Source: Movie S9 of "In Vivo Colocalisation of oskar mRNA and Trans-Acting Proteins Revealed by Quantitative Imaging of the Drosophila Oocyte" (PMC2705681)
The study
The authors inject molecular beacons (hairpin probes that fluoresce when they bind their target) into living egg chambers to light up the native oskar mRNA, film it by spinning-disk confocal microscopy in 3D, and track it with software. oskar is made in nurse cell nuclei and passes through ring canals into the oocyte. They compare normal egg chambers with mutants for proteins thought to act on oskar.

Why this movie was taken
It tests the role of Hrp48, an RNA-binding protein that binds oskar. The egg chamber is mutant for Hrp48, and the view is of a nurse cell and its nucleus. The signal is the oskar beacon (Cy5 or TMR; which one is not stated for this movie). The recording and coloured tracks of individual particles are shown in parallel, apparently recording left and tracks right. Arrowheads mark oskar mRNA-protein particles; a circle marks a track's last time point. Track colours are assumed only to tell particles apart. The movie opens with a title card and ends with credits. Frame interval and scale are not given.

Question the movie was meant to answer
How is oskar mRNA distributed in a nurse cell lacking normal Hrp48, and how does it move over time?

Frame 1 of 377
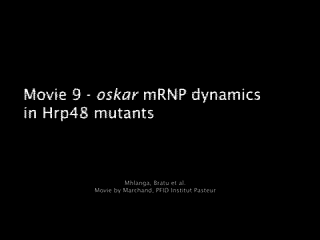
The Drosophila egg chamber is a germline cyst of fifteen nurse cells and one oocyte, joined by ring canals and wrapped in follicle cells. The polyploid nurse cell nuclei transcribe oskar, package it with proteins into mRNPs, and export it to the cytoplasm. From other work, dynein then carries oskar along microtubules through the ring canals into the oocyte, where kinesin-1 moves it toward the posterior pole. There, Oskar protein organises the pole plasm that specifies germ cells and the abdomen, so the mRNA must stay silent on the way.

Hrp48, an hnRNP A/B-family protein, binds oskar; in other studies it is needed for this repression and for posterior localization. Because such proteins can join a transcript in the nucleus, losing Hrp48 might alter the mRNP before it reaches the oocyte. The nurse cell view can therefore test whether oskar still leaves the nucleus, forms discrete particles and makes directed runs, or instead collects somewhere or only jitters. A beacon reports where oskar RNA is, but not whether it is translated.

No cell is visible yet: the title card only names oskar mRNP dynamics in Hrp48 mutants, so the state of the RNA is still unknown.

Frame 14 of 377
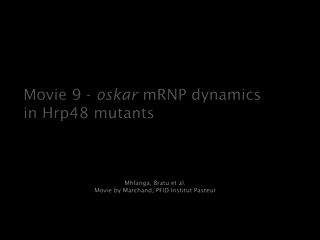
The mutant nurse cell is still out of view: only the title card fades over this interval, so the frames say nothing yet about how oskar RNA behaves without normal Hrp48.

When the beacon signal appears, its distribution and its motion will answer different questions. Signal held in or around the nucleus would suggest that mRNPs are made but not released or dispersed properly, whereas separate particles spread through the cytoplasm would show that export and particle assembly can proceed in this mutant. Long, straight displacements would point to motor transport along microtubules; short back-and-forth steps would fit diffusion, tethering or frequent motor detachment. Bulk cytoplasmic flow could also carry particles, but neighbours would then tend to move together. Hrp48 is an essential gene (PMC4551846), so the allele may only reduce or alter it. In other work, depleting Hrp48 from the germline did not abolish oskar granules or early enrichment of oskar in the oocyte (PMC9042795), so normal-looking particles here would not prove the protein dispensable.

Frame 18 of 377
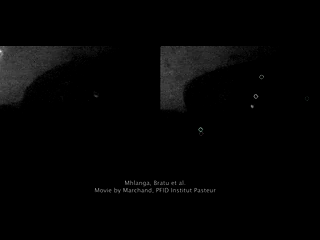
The mutant nurse cell comes into view with oskar beacon signal in two forms: a broad haze that stops at a sharp curved edge, and at least one compact spot in the darker area beyond it. The haze most likely fills a neighbouring cell, and its edge that cell's border: in the paper's normal egg chamber (Movie S1), beacon forms a similarly bright, sharply bounded cell beside a darker nurse cell that it later enters. The haze may combine dispersed oskar with unbound beacon, since hairpin probes are never fully dark. A brighter patch within it, at the border of the view, could be concentrated RNA or trapped probe.

The spot is probably an mRNP holding enough oskar to stand out, and the track symbols mark several more candidates outside the haze. If these are genuine, oskar can still assemble into particles with Hrp48 impaired. Brightening here is the fade-in, not RNA accumulating, and no displacement is established yet. The two panels do not match exactly, so their spots cannot be paired with confidence.

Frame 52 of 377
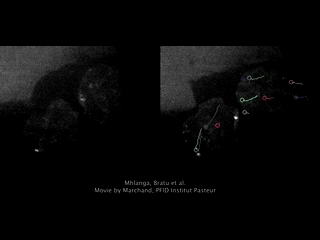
Two rounded compartments, most likely nurse cell nuclei, come into view with weak, grainy oskar beacon signal and brighter spots at or near their edges, with a few inside the upper one. In the paper's normal egg chamber (Movie S1), a labelled nurse cell nucleus appears in this way, as beacon spreading from a bright neighbouring cell becomes sequestered in it. Filling with beacon fits here too: both compartments emerge in both panels, which show different sections, while the haze away from its edge brightens by only about a fifth. A change of focus could contribute. The brightening reports probe arrival, so it is not evidence of new transcription, and the dark gap is probably nurse cell cytoplasm that holds less probe.

The spots persist as they move, which supports stable particles existing despite impaired Hrp48. Those at the rims could be mRNPs gathering near nuclear pores, but this view cannot show export. Neighbouring tracks lengthen steadily and nearly in parallel, and the compartments shift with them. Movement of the compartments themselves, or drift, therefore explains most of this better than independent motor-driven runs, which would have to be measured relative to the compartments.

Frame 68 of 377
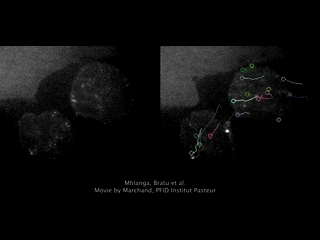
The mutant nuclei hold oskar in many separate particles, and these travel mainly with the compartments they occupy. In the upper compartment, widely spaced tracks advance by similar amounts with its edge, which shifts by about an eighth of its diameter toward the haze while turning only about three degrees. In the lower one, the particle in the middle and the bright spot on the flank both shift obliquely with the retreating border, while those near the far end move much less, and the whole appears to turn slightly the other way. Two compartments moving differently argue against simple rigid drift. None of these tracks clearly shows a motor-driven run.

More spots now appear across both compartments as their outlines become fuller, and the diffuse signal inside the upper one nearly triples on this display, in both panels. Beacon collecting in the nuclei and lighting mRNPs already present would explain this, as would particles entering focus; new assembly is not needed. The spots may lie inside, or on a surface that the focal plane grazes. If inside, oskar mRNPs assemble before export, but this view cannot separate the two.

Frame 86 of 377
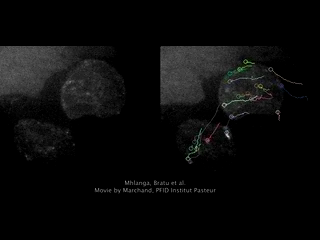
The upper compartment now appears to roll while it shifts, carrying its oskar particles with it. Particles near its top travel furthest toward the haze, those on the haze-facing side also sink slightly, those on the opposite side climb, and those along the base shift least. This ordered pattern fits a turn of twelve to fourteen degrees plus translation. The haze does not share the shift and the dark gap narrows, which argues against simple stage drift.

Because the particles largely keep their spacing, they are probably held in or on the compartment, as mRNPs confined in a nucleus or docked at its envelope would be; motor-driven runs would break the pattern, and none clearly does. Cytoskeletal forces or pressure from neighbours could turn a nucleus, but the cause is not visible.

The upper interior also brightens by about a third while the haze beyond the gap begins to dim. That fits beacon continuing to pass from the neighbouring cell and collect in this nucleus, although bleaching could also dim the haze.

The lower compartment flattens as its upper border retreats and its particles sink. Its bright spot lengthens, through deformation or two particles separating; fusion or fission cannot be inferred.

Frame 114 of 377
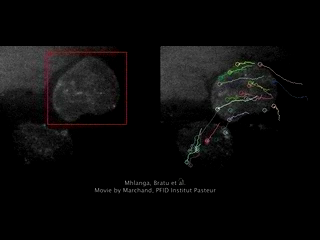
The upper compartment keeps turning in the same direction but more slowly, adding only about six degrees before playback is held, and it carries its oskar particles with it. Particles near its top move furthest toward the haze, those on the haze-facing side sink, those opposite climb, and those at the base lag. The lower compartment's particles nearly stop, so the two move independently, further weakening stage drift as a common cause.

The upper outline also changes: its haze-facing flank straightens as the gap narrows, and the notch in its base deepens. Pressure or cytoskeletal pulling could bend a nucleus this way, but a rotating, lobed nucleus would also present a new cross-section. Its interior brightens by another fifth while the haze dims slightly more, as continued collection of beacon would produce.

Several bright particles now lie well inside this outline, and one near the middle becomes elongated or resolves into two. If this is a nucleus, they could be intranuclear mRNPs or lie on its near surface. None clearly outruns its neighbours, so confinement or tethering remains likelier than motor transport.

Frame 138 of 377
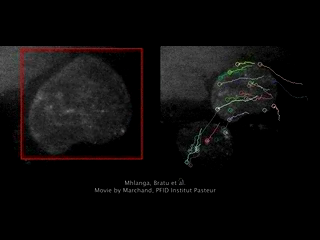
The mutant nurse cell shows no measurable activity over this interval: playback is held on one moment while the upper compartment is enlarged, so its apparent growth is not swelling and the covered lower compartment has not gone. The oskar particles keep the same relative positions and no track lengthens. That stillness says nothing about whether they are tethered.

The enlargement makes their distribution easier to read. oskar signal forms a grainy haze throughout the compartment, with brighter foci both inside and along the haze-facing rim, and one near the opposite flank. If this is the nucleus, as the authors' choice of it suggests, impaired Hrp48 neither abolishes oskar particles nor gathers them all into one site. The foci could be transcription sites, released mRNPs or particles at the envelope. The haze may partly be unbound beacon, since small injected oligonucleotides often accumulate in nuclei. The elongated central focus still cannot be separated into one particle or two.

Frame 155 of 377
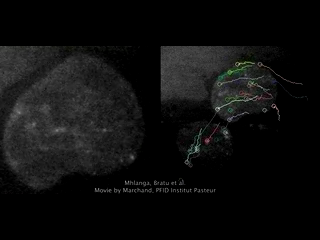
The mutant nurse cell shows no new activity: the recording is still held on one moment, the foci keep their relative positions and every track stays the same length, so the growing outline is magnification only.

The closer view does sharpen the distribution. oskar foci are unevenly spread, with several in the half nearest the haze, where the rim also carries a brighter, nearly continuous band, and a single strong one on the opposite flank near the base. If this is a nucleus, the band could be oskar mRNPs gathered at or just outside the envelope, but a rim cut obliquely by the focal plane would look similar.

The central focus is drawn out roughly along the compartment's earlier direction of travel. Smearing during exposure is unlikely to explain this, because just before the hold the compartment was moving by less than a tenth of the focus's length per recorded step. A close pair of particles, or RNA spread along one structure, fits better.

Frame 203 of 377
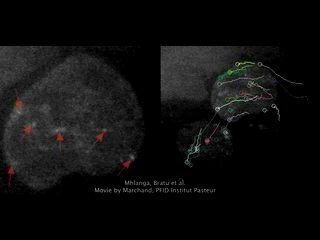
The mutant nurse cell shows no new activity, because the same moment is still held: the foci stay in place and every track keeps its length. What is new is the authors' reading, with six foci now marked as oskar mRNPs before the marks begin to fade. Three lie at or close to the rim, two on the haze-facing side and one on the opposite flank, while three lie well inside the outline.

If this is a nucleus, as seems probable, that mix suggests oskar is packaged into discrete particles that reach both the interior and the envelope despite impaired Hrp48, rather than collecting at one site. It does not show that any particle crosses the envelope. The label also cannot exclude transcription sites, since a polyploid nucleus carries many oskar gene copies.

The elongated central focus gets one mark, so the authors apparently count it as one particle. A softer patch nearby is left unmarked and may be diffuse RNA, unbound beacon or an out-of-focus particle.

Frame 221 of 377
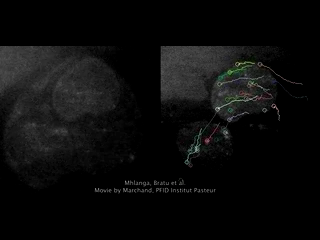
The mutant nurse cell still shows no new activity, since no track lengthens and the same moment is held until the enlarged view dissolves back to the original scale. The smaller rounded body that seems to form inside the compartment is therefore the same probable nucleus, with the same basal notch, drawn-out central signal and flank focus. It is not a nucleus appearing within a cell, and the dimming foci are not oskar mRNPs disassembling or losing RNA.

With the marks gone, the central focus has a bright point at its haze-facing end and a fainter extension behind it, whereas the neighbouring focus has its fainter part on the opposite side. Opposite asymmetries argue that these shapes are real rather than a shared effect of motion. Close pairs of unequal mRNPs, or RNA partly dispersed around a transcription site, are possible, but the signal is too noisy to choose.

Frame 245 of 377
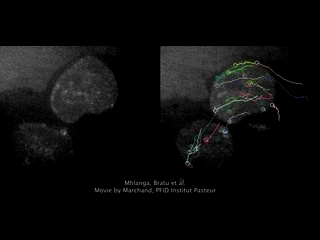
The upper compartment resumes its slow roll once playback restarts, still in the same direction and still carrying its oskar particles. Track ends near its top step toward the haze, those on the haze-facing side sink, those opposite climb, and the base lags. The whole step is only a few degrees, and no particle clearly leaves the pattern, so confinement or tethering within a turning nucleus still fits better than motor-driven runs. The lower compartment hardly moves, which again suggests that the two turn independently.

The drawn-out central focus now looks more like a string of separate points within a curved group of foci. That modestly favours closely spaced mRNPs over one stretched particle, although rotation may simply have changed the plane being sampled. The lower flank focus changes from a faint ring-like form to a brighter core. It could be a cluster of particles passing through focus, and there is no firm evidence that it is gaining RNA.

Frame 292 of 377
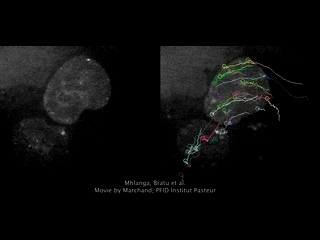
The upper compartment, almost certainly a nurse cell nucleus, rolls on by about another six degrees and still carries its oskar particles. The roll is uneven: about half of it comes early, then the nucleus nearly pauses before a slower turn. The flank particle away from the haze climbs, the haze-facing one sinks, those at the top travel furthest, and the basal notch swings round and deepens. No particle clearly outruns this pattern, so retention in or on the nucleus remains likelier than motor-driven runs.

The haze in the neighbouring cell loses about a quarter of its brightness while the nucleus keeps its own. Uniform bleaching or a general loss of signal would not do this; beacon held in the nucleus while the neighbouring pool shrinks would.

A rim focus near the top brightens several-fold at a fixed place on the nucleus, where a track was already present while the spot was dim. It is therefore probably an mRNP entering the viewed plane or binding more beacon, not a newly assembled one.

The lower compartment shifts only slightly. Its flank focus dims and rebrightens, so the earlier change to a brighter core looks like focus fluctuation. In the track panel, a diffuse patch below the upper nucleus hardly follows the roll and a small spot appears farther out, so both probably lie outside the nuclei, possibly as cytoplasmic oskar.

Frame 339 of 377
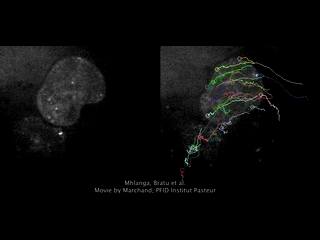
The upper compartment, almost certainly a nurse cell nucleus, turns by about seven degrees as it shifts, and its interior oskar foci turn with those at its rim. The flank focus climbs, the bright focus in the lower half and the cluster near the haze-facing rim both sink, and the central focus moves mostly sideways. Contents and boundary therefore move together, which suggests that mRNPs are held in the nucleoplasm or attached to chromatin; any independent motion is small beside the roll. The nucleus keeps its brightness while the neighbouring haze fades by almost another third.

The rim cluster brightens, changes from a streak to an irregular group, then fades to separate spots, while another interior focus brightens. Several mRNPs passing through focus could explain this without fusion or fission. A dark oval beside the notch may be nucleolus.

The lower compartment also shows a group of interior foci that brightens and then fades as its diffuse signal drops, while its flank focus brightens by more than half and stays bright. Because these change in opposite ways, the focal plane is probably sliding through it. Beneath it, outside both nuclei, a compact spot appears for part of the interval and vanishes, and the track panel shows a few more. They are probably cytoplasmic oskar particles, but none is seen leaving a nucleus.

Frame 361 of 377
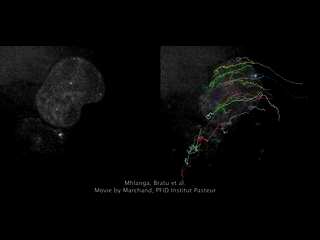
The nurse cell nucleus makes one last small turn of about one degree, still carrying its oskar foci, and then stays still. Track ends near its top step toward the haze and sink slightly, the central focus shifts the same way, and the basal notch keeps its shape. The tracks then stop lengthening, probably because the final time point is held, so this is not evidence that rotation has ceased.

The haze-facing rim cluster loses most of its brightness while the central and lower foci persist, which fits mRNPs leaving focus better than general RNA loss. The later dimming affects haze, nuclei and tracks together and is the closing fade.

Overall, oskar forms discrete particles inside a nucleus and at its rim despite impaired Hrp48. They move mainly with that nucleus, suggesting retention or tethering; small independent movements remain possible. The movie resolves no export event or motor-driven run, and without a normal egg chamber beside it, it cannot show what Hrp48 loss changes.

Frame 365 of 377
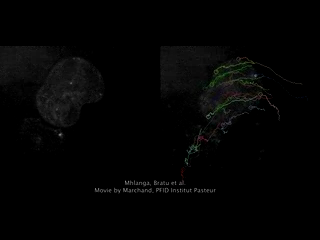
The nurse cell nucleus and its oskar foci show no new activity: the last time point is still held, outlines and foci keep their places, no track lengthens, and the whole view dims together in the closing fade. The dimming therefore does not report RNA loss or beacon bleaching.

The finished tracks do summarise two kinds of motion. Over the upper nucleus they form long, roughly parallel arcs, as expected if mRNPs are carried by its roll and shift. Around the lower compartment several end in compact tangles, which suggests that once the compartment slowed, its particles only jittered locally. Confined diffusion or tethering would produce such knots, but so would localization error on dim spots. The small wiggles along the arcs carry the same ambiguity, so separating true mRNP mobility from nuclear motion would require subtracting the roll, and testing Hrp48's role would require the same measurement in normal egg chambers.

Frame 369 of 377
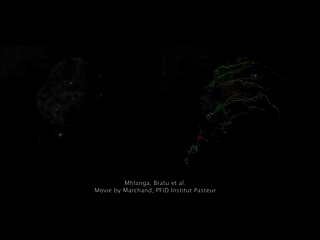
The nurse cell nucleus and its oskar foci show no new activity: the last time point is still held, every focus and track end keeps its place, and the closing fade deepens. The compact foci, especially the one beside the lower compartment, outlast the haze only because they started brighter. That fits oskar concentrated in mRNPs above a dilute background, but says nothing about RNA stability.

The finished tracks refine my description of roughly parallel arcs. The track over the flank away from the haze climbs steeply to a last-position mark roughly matching the flank focus, while those near the top run mostly sideways and those by the base stay short. This difference in direction and length is what a rolling, shifting nucleus would impose on mRNPs held in or on it. Retention therefore remains the simplest reading in this Hrp48 mutant, although slower movement within the nucleus could be hidden beneath the roll.

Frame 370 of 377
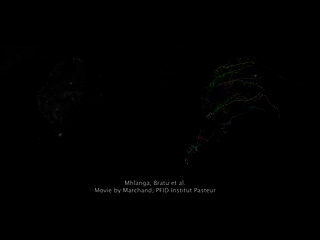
The nurse cell nucleus and its oskar foci show no new activity: the last time point is still held, every focus and track end keeps its place, and only the closing fade deepens. The dimming therefore says nothing about the RNA.

One finished track deserves caution. It runs fairly straight and obliquely between the base of the upper nucleus and the tangles around the lower compartment, and might be taken for an mRNP transported along a microtubule. Its direction matches the early oblique shift of the lower compartment, however, so passive carriage is probably enough to explain it. The track's shape alone cannot exclude a motor-driven run in this Hrp48 mutant, because the particle's speed relative to its surroundings is not shown.

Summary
In the germline cyst, nurse cells transcribe oskar, package it into mRNPs and send it to the oocyte, where it is localized and translated. Hrp48 is known from other work to bind oskar and support its repression and localization. In this mutant, two rounded compartments, almost certainly nurse cell nuclei, come into view by frame 52, with a grainy beacon haze and separate foci, beside a brighter neighbouring cell. From frames 52 to 108 the upper nucleus brightens more than fourfold on this display, shifts, and rolls by about twenty degrees, carrying its foci with it, while the lower one moves differently and nearly stops. Playback is held from frame 109 to 238, partly for an enlarged view, so no biology elapses; at frame 203 the authors mark six mRNPs, at the rim and inside. From frames 238 to 350 the nucleus turns by roughly another sixteen degrees, more slowly and unevenly. It keeps its brightness while the neighbouring haze falls to about half. Foci brighten and dim, probably by crossing the focal plane. The last time point is then held, and the dimming through frame 370 is only the closing fade.

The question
The movie answers this partly. With impaired Hrp48, oskar still forms many discrete particles, spread through the interior and along the rim of a nucleus rather than gathered at one site (frames 68, 203 and 339). Their movement mostly follows that nucleus: once its shift and roll are subtracted, foci near the middle stray by about a twentieth of its diameter, although several travelled about half a diameter. Rim foci on one side stray further but together, as a changing outline would make them. This suggests retention or tethering. A few spots outside the nuclei (frames 292–339) are probably cytoplasmic particles, but I saw no export event and no clear motor-driven run. The tangles around the lower nucleus suggest local jitter, but localization error could produce them too. The result agrees with other work in which depleting Hrp48 left oskar granules and early oocyte enrichment intact and disturbed localization later, in the oocyte (PMC9042795). Without a scale, frame interval or matched normal egg chamber, the movie cannot give mobility values or show what losing Hrp48 changes.

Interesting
1. The upper nucleus rolls by thirty-five to forty degrees in all, fastest around frames 68–86, while its neighbour shows little lasting turn; its basal notch deepens meanwhile. Cytoskeletal forces or local flow could drive this, and the notch may be true bending or a lobed shape turning through focus. I am confident of the rotation, but not of its cause or any link to Hrp48. Label lamin and chromatin in three dimensions, depolymerize microtubules or actin separately, and compare with normal chambers.

2. The nuclei brighten and the upper one stays bright while the haze in the neighbouring cell fades (frames 52–350). In the normal Movie S1, beacon likewise spreads from a bright cell and is sequestered in a nurse cell nucleus, so the nuclear haze may largely report probe uptake rather than oskar abundance. I am fairly confident of the change, less so of its cause, since bleaching and focus could contribute. Inject a non-targeting beacon with a second dye.

3. A focus at the flank of the lower nucleus changes from a faint ring to a spot about three times brighter (frames 240–300) and persists while that nucleus fades (frame 339). It could be a perinuclear cluster of mRNPs, a transcription site at the nuclear edge, or trapped probe. My confidence in any of these is low. Combine the beacon with a nuclear pore marker, an oskar intron probe and a non-targeting beacon.

